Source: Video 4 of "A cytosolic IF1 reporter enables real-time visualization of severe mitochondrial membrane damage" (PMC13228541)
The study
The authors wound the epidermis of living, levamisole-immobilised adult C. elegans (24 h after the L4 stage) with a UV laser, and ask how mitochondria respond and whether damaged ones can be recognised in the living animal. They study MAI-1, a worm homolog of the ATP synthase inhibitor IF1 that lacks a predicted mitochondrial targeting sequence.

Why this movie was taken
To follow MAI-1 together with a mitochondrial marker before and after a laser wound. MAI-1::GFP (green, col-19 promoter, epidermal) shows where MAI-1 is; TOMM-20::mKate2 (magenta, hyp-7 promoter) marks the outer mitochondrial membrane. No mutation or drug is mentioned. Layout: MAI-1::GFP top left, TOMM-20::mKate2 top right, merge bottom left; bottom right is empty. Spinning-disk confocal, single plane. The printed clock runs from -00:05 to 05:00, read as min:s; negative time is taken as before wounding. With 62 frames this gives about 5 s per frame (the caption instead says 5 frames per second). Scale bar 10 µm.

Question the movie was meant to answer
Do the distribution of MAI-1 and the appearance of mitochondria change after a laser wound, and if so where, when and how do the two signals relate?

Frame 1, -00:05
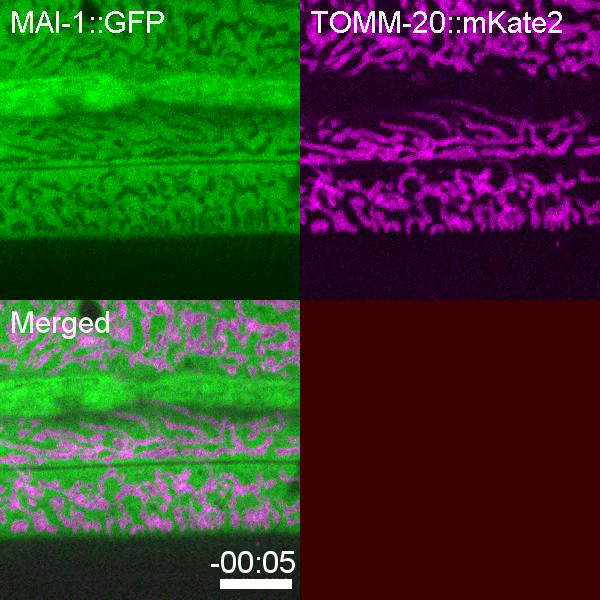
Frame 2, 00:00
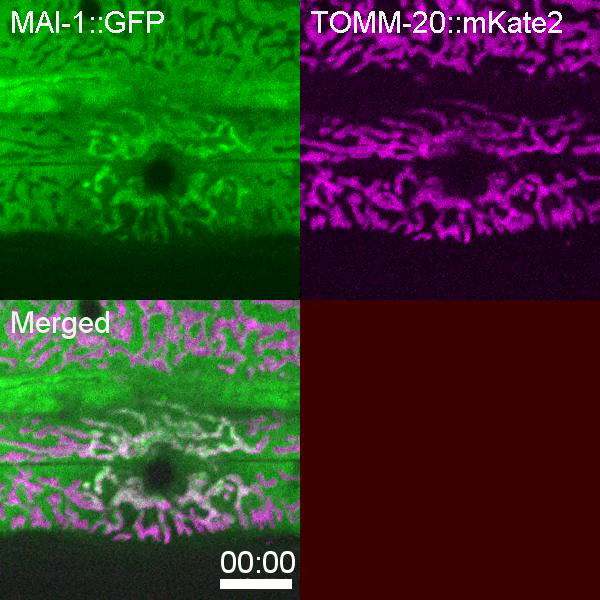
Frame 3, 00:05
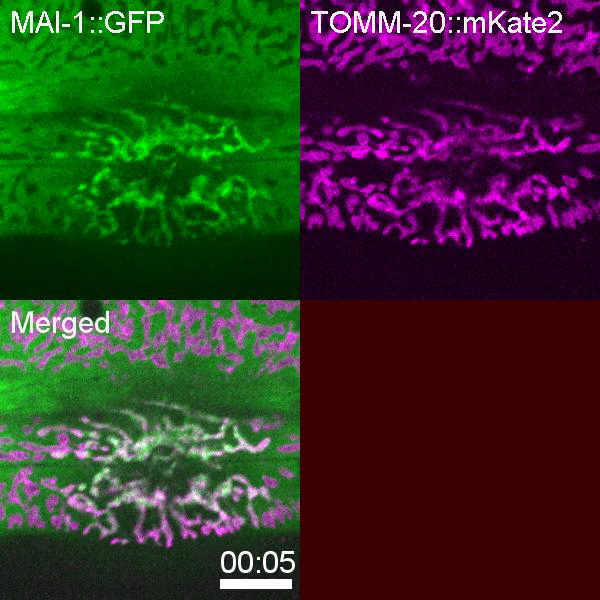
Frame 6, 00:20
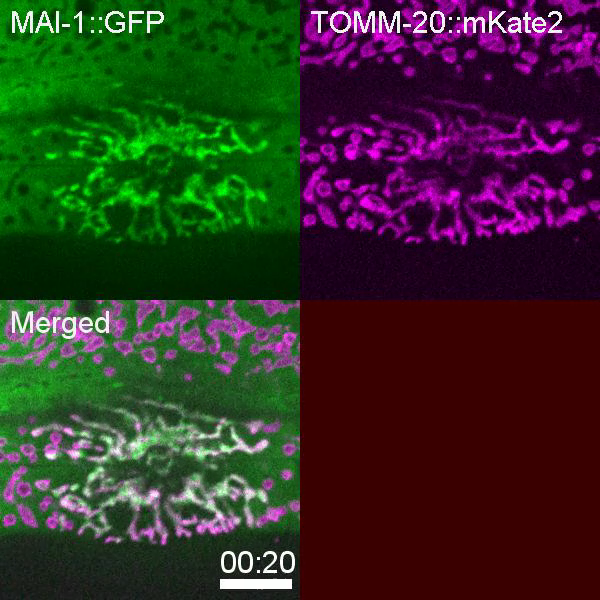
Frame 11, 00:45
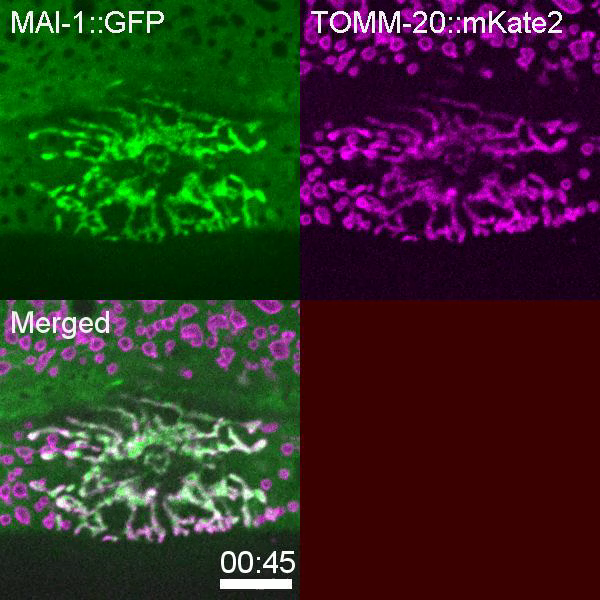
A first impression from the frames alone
Cytosolic MAI-1 switches from exclusion to mitochondrial capture within one frame interval. Seen: at -00:05 tubules are dark silhouettes in MAI-1, and at 00:00 many carry MAI-1 along their TOMM-20 outline while the cytosol between them dims. Known: IF1 normally acts in the matrix, and MAI-1 has no predicted targeting sequence. Inference: about 5 s is too short for synthesis and seems short for classical import, so existing protein probably binds sites newly exposed by damage, or enters through leaky membranes.

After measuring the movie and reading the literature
Cell protein floods wounded mitochondria within one frame
When a laser wounds a worm's skin, a protein normally shut out of mitochondria marks the nearby damaged ones by the very next picture, probably because their membranes leak and the protein then sticks to the ATP-making enzyme inside; the paper itself reports and tests this.

First, what this movie cannot show: the cause. It has no matrix marker, free-GFP or knockdown arm, and samples every 5 s or so.

Before the wound, mitochondria are dark gaps in a cytosol full of MAI-1: 0 of 114 TOMM-20 segments are brighter than their surroundings. In the first picture after the pulse, 59 of 64 within 12 µm are; 1 of 11 at 12-15 µm and 0 of 28 farther out are not yet exceptions to exclusion worth more than that. By 5 s 12 of 16 at 12-15 µm have switched, and by 5 min 17 of 32 beyond 15 µm. Correlation at 3-6 µm goes from -0.75 to +0.71 without drift or saturation. This is one wound; segments are not independent.

Three other movies carry a cytosolic IF1 reporter. All 4 wounds show capture, but it is clearly fast in only 2 (v3, v6); MTS-less MAI-2 is weak at first and human IF1 slow. In v2, without MAI-1, matrix GFP and TMRE disappear in the same interval while the membranes stay.

The reader's inference, that existing protein enters leaky mitochondria and binds exposed sites, is well supported by the paper's tests: free GFP does not accumulate, neither half of MAI-1 is recruited, ATP synthase RNAi reduces recruitment, depolarising drugs do not cause it. Both alternatives the reader offered seem to be needed together.

Evidence against a simple instant-capture story: after single-mitochondrion wounding MAI-1 dips and rises above baseline only after about 40 s (Fig. 5E, n = 5), and the large-wound ROI curve stays near baseline at first (Fig. 5B, n = 3). RNAi leaves residual recruitment. In my first post-wound frame, 22 of 64 segments do not exceed the pre-wound cytosol, so filling may explain those; 42 of 64 do exceed it, so filling alone cannot explain the rest. An earlier pixel average (113 v 108) had suggested filling more strongly; I narrow that reading.

The finding is the paper's headline. Fig. 2E is this movie, Fig. 2D times it at 200 ms, Fig. 2F plots the correlation flip, and the Discussion gives the exposed-ATP-synthase model. Tests the reader proposes were requested in review and done. Outside the source, cytosolic MAI-1 at rest was known in 2017 and local mitochondrial destruction by laser in 2020. Nothing substantive is left as new.

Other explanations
1. Passive filling only. FOR: 22 of 64 frame-2 segments do not exceed the pre-wound cytosol, and the pixel average is level with it (113 v 108). AGAINST: 42 of 64 do exceed it, all but 5 of 64 exceed local cytosol by >10%, 65 of 66 exceed it at the end; free GFP and truncations do not accumulate. About 3% as the whole story.
2. Ordinary import through TOM/TIM. FOR: IF1 normally acts in the matrix. AGAINST: no targeting sequence; membrane potential is lost there; onset by 200 ms (Fig. 2D). About 1%.
3. Autofluorescence, photoconversion or bleed-through. AGAINST: TOMM-20::mKate2 alone gives no 488 nm signal at 5 min (Fig. S2F); green does not rise on mitochondria in 3 of 3 v2 wounds by eye, panel green means fall or stay level; ultrasound, needle and cold also recruit. About 1%. Not tested: the 488 channel in the first seconds without a green reporter.
4. Depolarisation itself. AGAINST: v6 a2 mitochondria lose and regain TMRE without MAI-1 (Fig. 5C); FCCP, oligomycin and rotenone negative. About 1%.
5. Another inner-membrane ligand instead of, or mainly besides, ATP synthase. FOR: residual recruitment after RNAi; ATP synthase loss may change the inner membrane itself. Not excluded; about 6% as the main ligand.

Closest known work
Nearest: PMC13228541 (source, opened): same finding, faster sampling, controls and mechanism; the reader's finding adds nothing.
Nearest outside it: PMC5568743 (opened at passages): GFP::MAI-1 is non-mitochondrial in the worm and MAI-1 can inhibit the ATPase (citing Ichikawa 2006); no wounding, no recruitment.
PMC7044169 (opened at passages): laser wounding destroys the local epidermal mitochondrial network within seconds and fragments the rest; no MAI-1.
PMC12590881 (abstract opening only): Galectin-3 is enriched on mitochondria with ruptured outer membrane; Parkin-dependent, different ligand class.
PMC3041923 (abstract opening only): IF1 binding to F1-ATPase in vitro.
Left as new beyond the source: only the radial counts, a description of one wound.

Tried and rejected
My first reading, that frame-2 mitochondria only match the former cytosolic level, came from a pixel average and was narrowed by segment counts. The first automatic centre for cIF1 in v5 was wrong and was redone from the dark hole. v5 has merged panels only, so its correlations are approximate. Drift, saturation and scaling rejected as causes. Outline binding untestable at this resolution. v3 was decoded every second frame, so its 00:00 frame was not seen. Sub-5-s timing cannot be had from this movie. No directly usable IF1 binding rate found.

